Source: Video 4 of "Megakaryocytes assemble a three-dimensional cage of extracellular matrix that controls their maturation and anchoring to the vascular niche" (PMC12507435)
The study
The authors examine the matrix around megakaryocytes (the large bone marrow cells that make platelets) in mouse bone marrow, and test what integrins, the cells' matrix receptors, do there, using mice lacking β1 and β3 integrins in the megakaryocyte lineage.

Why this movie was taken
It is part of a flow adhesion assay. This is the control genotype, Pf4Cre (Cre recombinase only, integrins present); a companion movie shows the double knockout. Megakaryocytes freshly isolated from bone marrow were seeded in a PDMS channel coated with a matrix protein, left 15–45 min at 37 °C, then perfused by a peristaltic pump and filmed for about 1 min (20x). The flow is given as 300 s-1 in one place and 300 µm/s in another. The coating is not stated for this file; the matching figure uses fibrillar fibronectin, and laminin and fibrinogen were also tested. Bright field, no fluorescent marker, single panel. Scale bar 50 µm; no printed clock. The paper does not identify the smaller cells and debris.

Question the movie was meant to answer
How do control megakaryocytes on a coated surface behave when flow is applied?

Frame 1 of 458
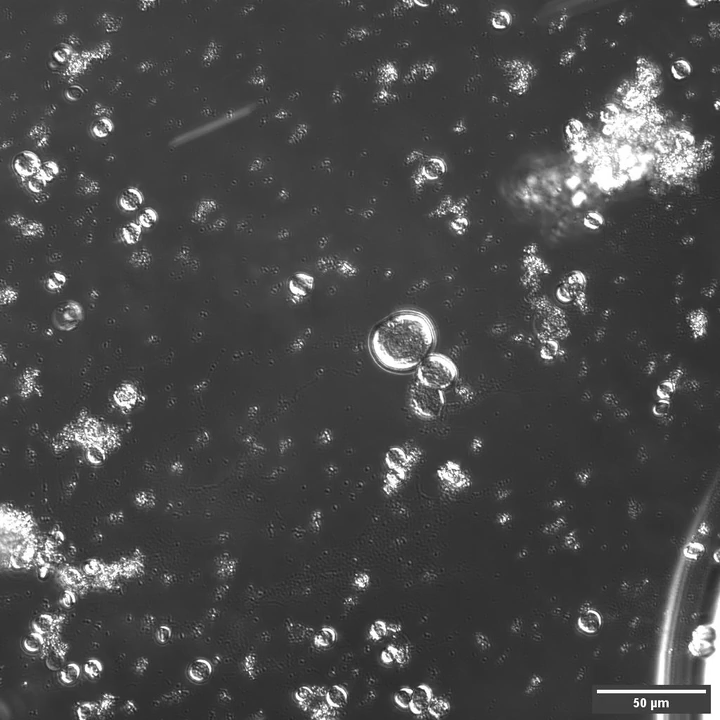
The large round cell at the centre, about 30 µm across with granular cytoplasm, is almost certainly a megakaryocyte, its size reflecting repeated DNA replication without division. It touches one granular cell of roughly 15 to 17 µm, which in turn touches a second of similar size; these may be smaller or less mature megakaryocytes, though bright field cannot settle that. The scattered cells of about 10 µm are probably other marrow cells carried through the isolation, and the granular clumps are probably aggregated debris or lysed cells.

In marrow, megakaryocytes sit against matrix near sinusoids. From other work, their β1 and β3 integrins bind ligands such as fibronectin and laminin and, through talin and kindlin, couple them to actin, so that a cell can resist drag from passing fluid. These control cells keep both integrin classes, so the flow will test whether the bonds formed during the 15–45 min incubation hold. A large cell protrudes further into the stream and takes more drag, which makes it a demanding test.

At present the megakaryocyte is rounded with a smooth outline and no visible lamellipodia or proplatelets, so it has not obviously spread. Rounding does not rule out adhesion, and one frame cannot show which cells are anchored rather than merely settled. One faint streak suggests that suspended material is already moving.

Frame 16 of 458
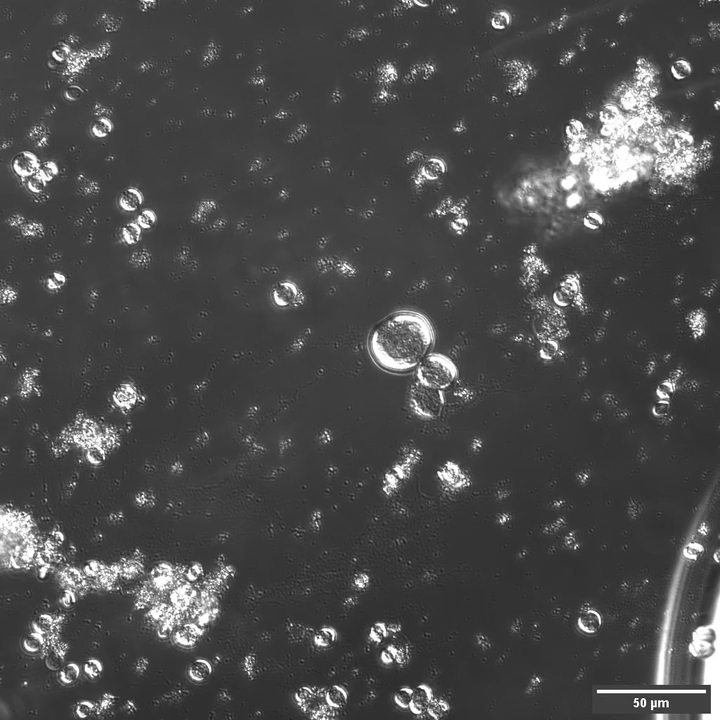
Flow is now pulling at these cells, and the megakaryocyte stays attached while yielding slightly. It remains round, but both its upstream and downstream borders are already about 0.6 µm farther downstream after some 2 s, while its companions and surface granules barely move. Material in the stream smears into streaks, as one did in the first frame, so flow had probably already begun then. Drag is evidently below what would tear the cell off; integrin bonds to the coating are the likely anchor, though this movie alone cannot show that. A large aggregate sweeps past, overlapping the lowest companion in projection, without dislodging the group, then an aggregate, probably the same one, comes to rest downstream beside existing debris.

Weaker contacts fail or slip. A small cell on the clump just below the group disappears, as does a lone cell farther downstream. Another small cell near the megakaryocyte creeps about 8 µm downstream, far slower than the streaking material, so it is probably rolling or sliding on short-lived bonds or near-wall friction. Many other small cells stay put, so retention is not unique to megakaryocytes.

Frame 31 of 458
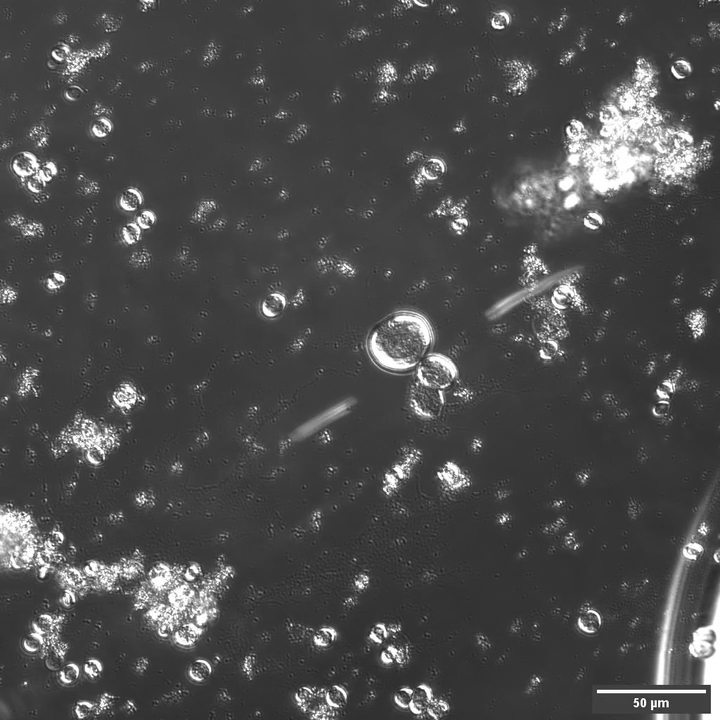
The megakaryocyte continues to resist the flow: it and its two companions stay attached, and its borders advance only another 0.3 to 0.4 µm downstream while two streaks of suspended cells or debris pass on either side. If the 458 frames span about one minute, distinct images come only about once a second and this interval lasts roughly 2 s. The exposure is not given, so the longer streak, near 45 µm, sets only a lower bound of some 45 µm/s on the stream. The cell has not visibly spread or deformed, so contacts already made during incubation probably carry the load.

The small cell upslope of the earlier creep keeps going, about 4 to 5 µm in each of the two seconds, and pulls away from a granule that stays on the surface. That is at least tenfold slower than the stream, which fits bonds breaking and re-forming or near-wall friction; rolling cannot be told from sliding here. A second small cell, in the debris upstream of the megakaryocyte, shifts only 2–3 µm, as if straining against a tether or neighbouring debris.

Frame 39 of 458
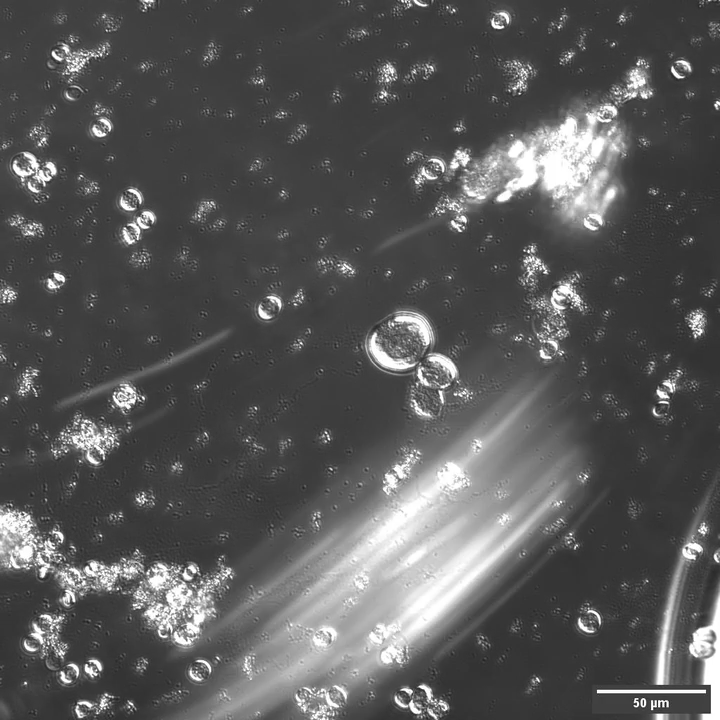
The megakaryocyte and its two companions still hold, with no visible shift or deformation, as a much larger load goes by. A mass of suspended material, smeared into a broad band, sweeps past just beside them. Cells and granular debris beneath it remain in place, so it is probably travelling above the surface. The trio did not bear a direct hit, and this tests their resistance to fluid drag rather than to collision.

The big aggregate upstream is less secure. Its main body shifts roughly 20 µm downstream in about 1 s and changes shape, but leaves its upper tip behind. It is probably sliding or pivoting on a few remaining contacts, with cohesion within the clump failing at the tip. A small cell at its lower edge keeps its position as the mass moves over or beside it, so that cell is probably held by the surface rather than by the clump.

The creeping small cell advances another 2 µm or so, still far slower than the stream.

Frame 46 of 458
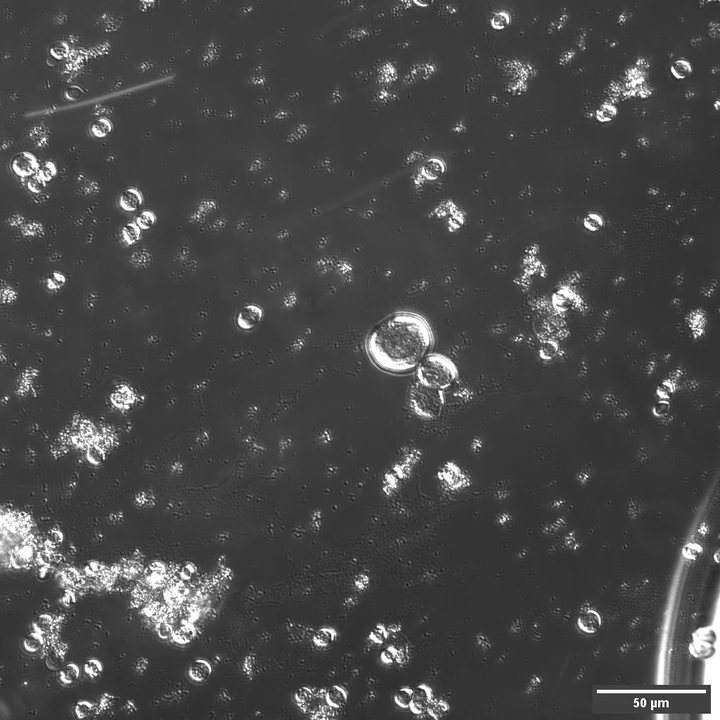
The upstream aggregate has lost its hold on the surface: its main body is gone within about 1 s of sliding, with no comparable mass landing in view, so the stream probably carried it away. A large mass catches more drag, and once some contacts fail, the rest must bear the load. The tip it left behind stays put, as do the small cells at its upper and lower edges. This supports the earlier reading that the lower cell was held by the surface rather than by the clump.

The megakaryocyte and its companions remain in place, still rounded. The small cells and debris beneath the passing mass also stay, consistent with it travelling above them.

The creeping small cell advances about 10 µm, faster than before. Its uneven pace suggests stick-slip on intermittent contacts, though fluctuating flow is possible. The granule it left behind now shifts roughly 4 µm downstream, so its hold was only temporary.

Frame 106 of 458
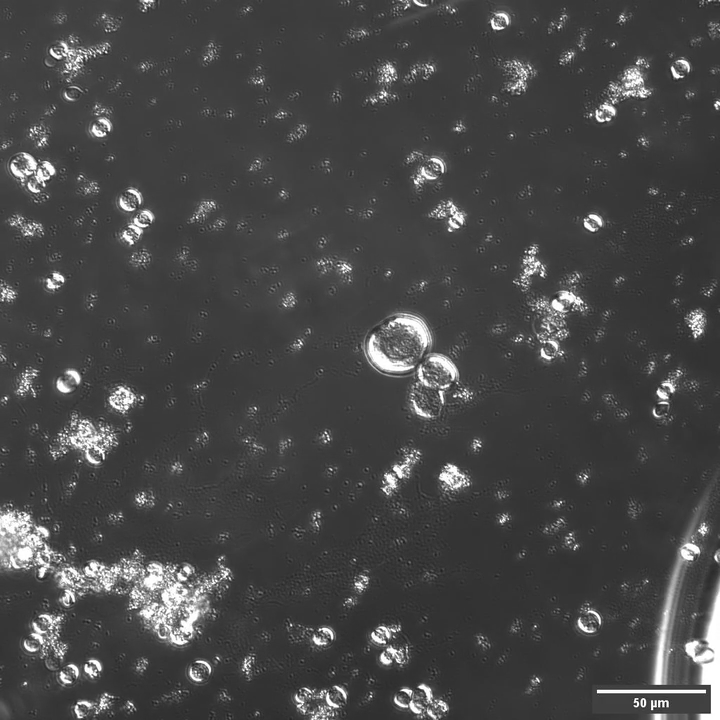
The stream is strengthening, and the megakaryocyte stays attached but keeps yielding. Over roughly 8 s both its borders move about 1.1 µm downstream while its companions barely shift, which suggests slow slip or tilting of the whole cell rather than stretching of one side. It remains round, without visible spreading, so adhesion here does not seem to require flattening; which receptors hold it cannot be seen. The longest complete streaks now reach about 75–90 µm, against roughly 45–60 µm in the first seconds, which fits a faster stream if exposure and height are comparable.

The creeping small cell travels almost 90 µm in a stop-and-go way: about 15 µm in each of the first two seconds, a near stop of some 1.5 µm, then 9 µm falling to 4 µm per second, and about 33 µm in the last second. Even then it probably still travels near the wall. Other cells slip at different times: one beside the large downstream debris jumps about 5 to 6 µm a second before the creeper's final leap, and two cells at the curved, probably PDMS, edge have been sliding for several seconds. This favours bonds breaking and re-forming independently on a background of rising drag, although pump pulses may contribute.

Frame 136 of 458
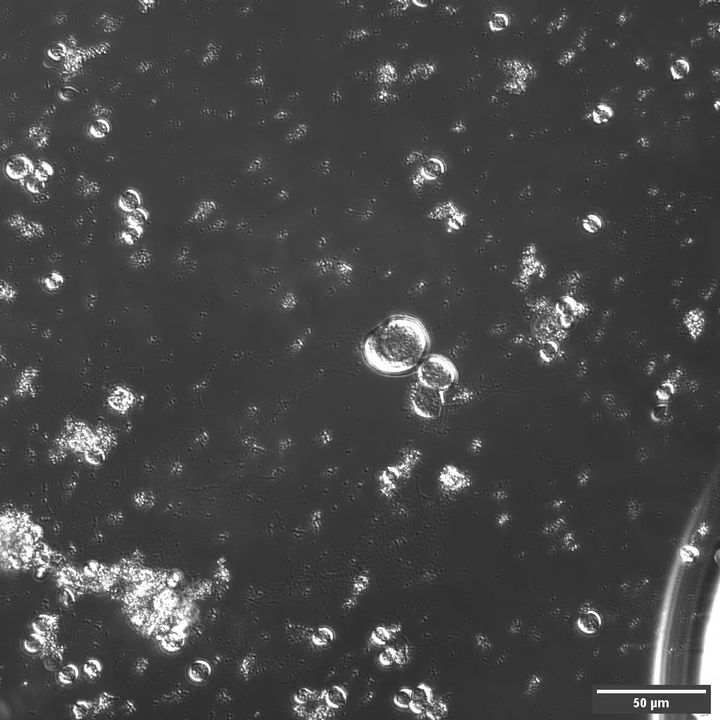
Drag rises further, and the megakaryocyte keeps its grip while weaker attachments give way. Complete streaks reach 110 to 170 µm, more than twice their early length, so the stream has probably accelerated. Around the middle of the interval two streaks bend around the trio, as expected if the attached cells deflect the fluid and material close to the surface. Within the last second or so, the tip left by the upstream aggregate vanishes, as do two cells at the probable PDMS edge that had been sliding for several seconds. That shared timing fits a flow pulse on top of the rise. The small cell at the tip's lower edge remains, further evidence that it has its own hold on the surface.

The megakaryocyte moves another 1 µm or so downstream, and its downstream side begins to taper. Nearby surface granules do not move, so this is not drift of the field; several small cells shift about 1–2 µm the same way. The megakaryocyte does not spring back within the interval, so slip or slow yielding of its contacts is as plausible as elastic leaning. Its companions barely move.

The large downstream aggregate deforms, its body and embedded cells sliding several µm while its far arm stretches thin, so its internal cohesion is yielding. The creeping cell is absent after about 1 s, probably carried out of view.

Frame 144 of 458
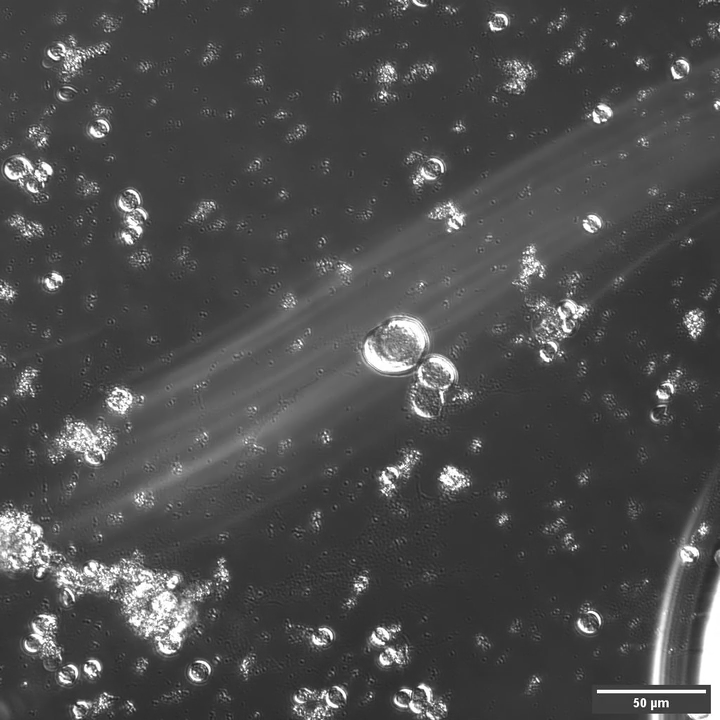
The megakaryocyte keeps its anchorage as another large load of suspended material streams directly across its position in projection, the closest pass so far. The cell shifts downstream by no more than about 0.5 µm, and its two companions hold. Granules and small cells beneath the band also remain, so the material is probably travelling above them, and this again tests resistance to drag rather than to impact.

The band runs for more than 300 µm in a single frame. With distinct images only about a second apart and the exposure not stated, that gives a lower bound of roughly 300 µm/s for a single mass, and even less if it is a train of cells. It therefore cannot decide between a shear of 300 s-1 and a flow of 300 µm/s. It is much longer than the early streaks, which supports a stream faster than at the start.

The large downstream aggregate creeps another 2 µm or so while its far arm stays connected, so it is probably still yielding internally. The megakaryocyte's contacts do not fail, but its small shifts have all gone downstream and now add up to about 4 µm, which points to slow slip or tilting rather than a fixed hold.

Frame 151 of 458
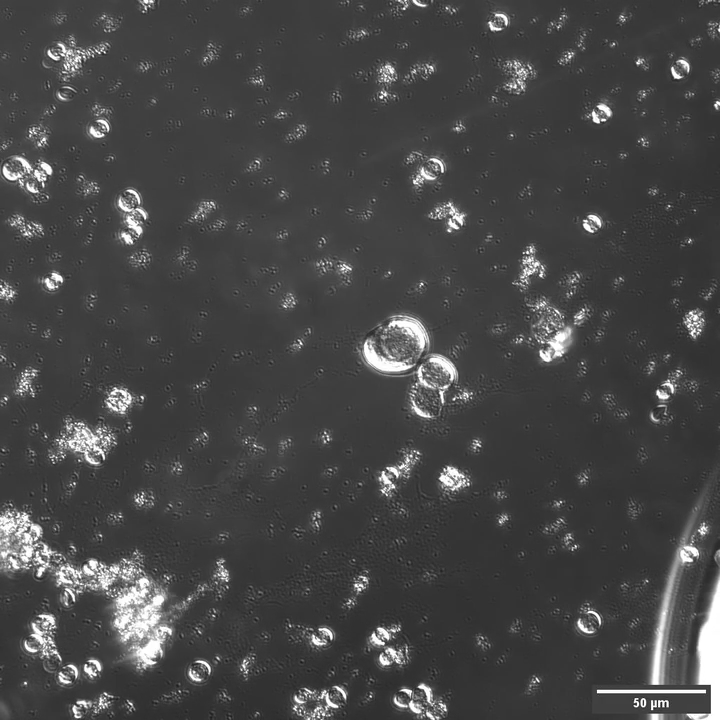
The flow appears to surge again, and the weaker assemblies yield while the megakaryocyte stays anchored. The main body of the large downstream aggregate slides about 10 µm, carrying its embedded cells, and is blurred by motion within the current frame. Its far tip stays on the surface, so the arm between them is drawn out into a thin strand. The bond between tip and surface is evidently outlasting the clump's cohesion, much as when the upstream aggregate left its tip behind.

At the same moment, a pair of small cells in the debris upstream of the megakaryocyte is pulled roughly 10 to 15 µm downstream, also blurred, onto or over another small cell at the debris's lower edge. A granular remnant stays near where the pair sat, as does most of the surrounding debris. Failure at two distant sites together favours a shared rise in drag, probably a pump pulse, over independent bond failures.

The megakaryocyte and its companions remain in place, with at most a sub-micrometre shift. The megakaryocyte is no longer quite round: a clearer, blunt taper lies on its downstream side beside the granular body, so drag is probably deforming it over retained contacts. Granules and cells beneath the departed band are still there, supporting passage overhead.

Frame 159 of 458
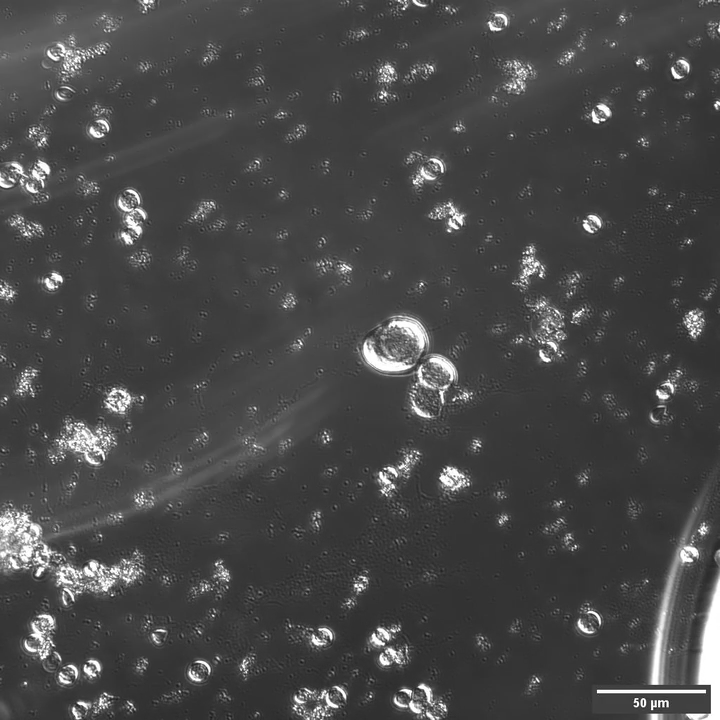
The large downstream aggregate has now broken apart under drag, while the megakaryocyte keeps its anchorage. Within about 1 s its stretched main lobe is gone, probably swept out of view. The far tip remains on the surface with a short stub of the strand, so the link parted within the clump rather than at the surface. The adjoining chain and the mass beyond it also stay, so adhesion varied along one aggregate. A small cell exposed where the lobe's lower edge lay is now drawn to a point, probably pulled by drag against its own attachment.

The two blurred small cells upstream of the megakaryocyte are both gone, while the cell at the lower edge of that debris, which they had been swept onto, keeps its original place. Its own contacts thus outlasted theirs. A cell in a far cluster moves about 3–4 µm downstream, but its neighbours hardly move.

The megakaryocyte keeps its downstream taper, its shift well under 1 µm, and its companions hold as long streaks, one about 135–145 µm, show that fast flow continues.

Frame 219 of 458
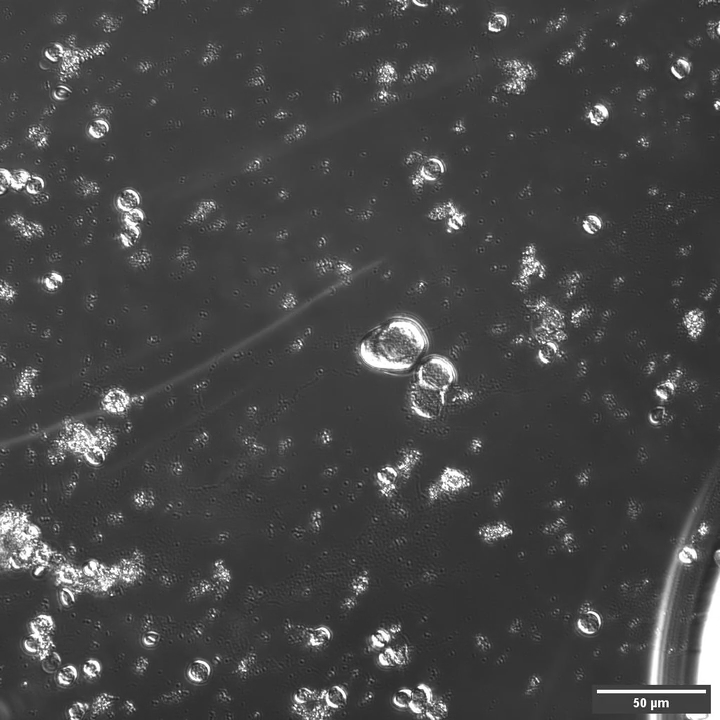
The megakaryocyte still holds against fast flow but yields further. Its downstream side moves about 1.5 µm, its upstream side about half as much, and its outline becomes more tapered over several seconds. Its companions stay fixed. This suggests slow viscoelastic stretching of the cell body over retained contacts, combined with slight slip at the base. Without lamellipodia, it does not look like active spreading.

Smaller cells lose ground gradually, without a mass detachment. The pointed cell below the large downstream aggregate creeps about 4 µm over roughly 8 s and becomes rounder, probably because the attachment pulling on it loosened. In the far cluster, one cell travels about 9 µm past its neighbour, which stays put, and a larger one slides toward the edge of view, showing how unequal the holds are.

The surface also captures material. A granular clump about 15 µm long appears downstream of the trio and is still in the same place about a second later, so it has lodged. In the current frame, the debris clump above it has gained a downstream extension, which may have lodged too or may still be moving.

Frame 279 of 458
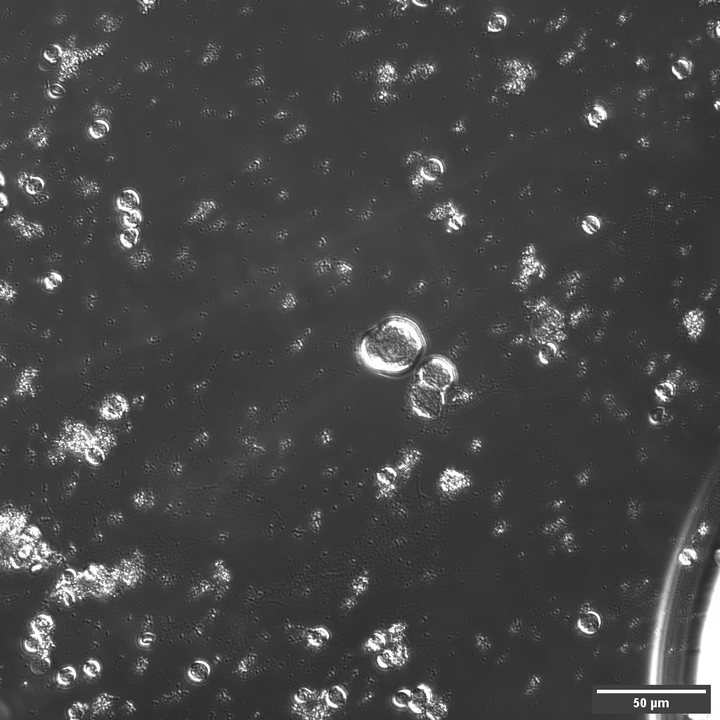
The megakaryocyte stays attached but slips slowly downstream, and a gap opens between it and its neighbour. Early in the interval its downstream tip draws back by under 1 µm and the taper becomes blunter. Over the rest of the roughly 8 s the upstream border advances about 1.5 µm in small steps and the downstream border about 1 µm. Both borders moving the same way means that contacts are probably turning over or the cell is tilting, rather than recoiling toward fixed contacts. Its companions stay put, so the trio has not slid as a unit.

The newly captured debris was held only briefly. The granular clump downstream of the trio stays for at least 3 s, then rotates and shifts about 15 µm in the same second that the extension on its neighbour disappears, and is gone a second later apart from a small remnant. The shared start favours another flow pulse over independent failures. Granular material then appears on a small-cell cluster farther downstream, possibly the same debris recaptured.

Near the end, the free end of the large downstream aggregate swings downstream within about 1 s and uncovers a small cell, so the remnant is still yielding internally. In the far upper cluster, one cell creeps about 12–14 µm, mostly early, as its neighbour stays fixed; elsewhere others shift 2–3 µm.

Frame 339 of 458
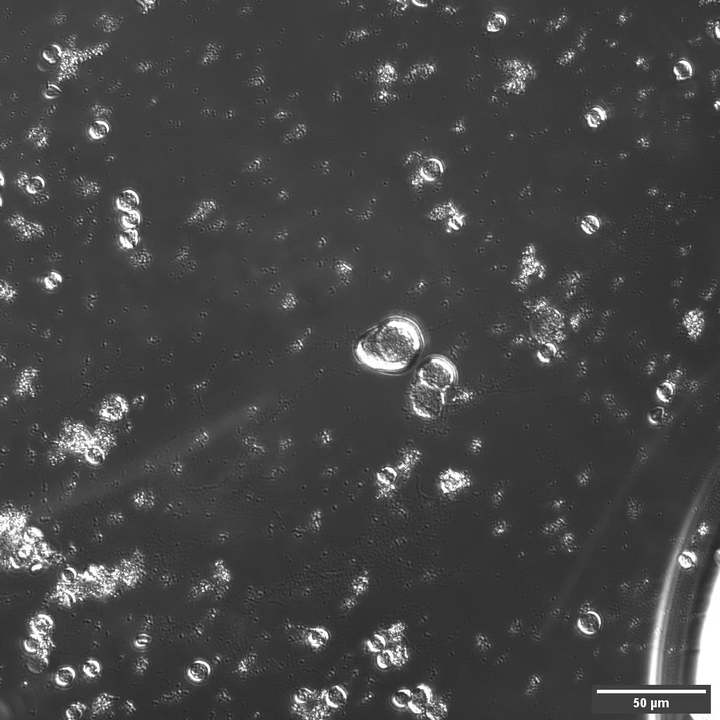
The megakaryocyte stretches without losing its place. Its downstream border moves out by about 1–1.5 µm into a blunt taper, while its upstream border, which had been creeping, now stays fixed for the whole interval. Drag is therefore probably drawing out a compliant margin over retained contacts. A clearer downstream lobe becomes easier to tell from the granular body, as if granule-poor cytoplasm or a bleb were being displaced that way. A small active protrusion is possible, but no lamellipodium is visible. Both companions hold, and the long streaks show that fast flow continues.

The surroundings are otherwise the calmest so far. Most small cells hold; a few lean or creep 1–2 µm downstream, and one at the probable PDMS edge turns almost in place, as if swivelling on a small attachment. A cell of the far cluster slides to the edge of view. A granule on the surface beside the megakaryocyte is lost, and a granular remnant in the upstream debris draws together within about a second. The large aggregates do not break further, so their remnants are probably the better-anchored parts.

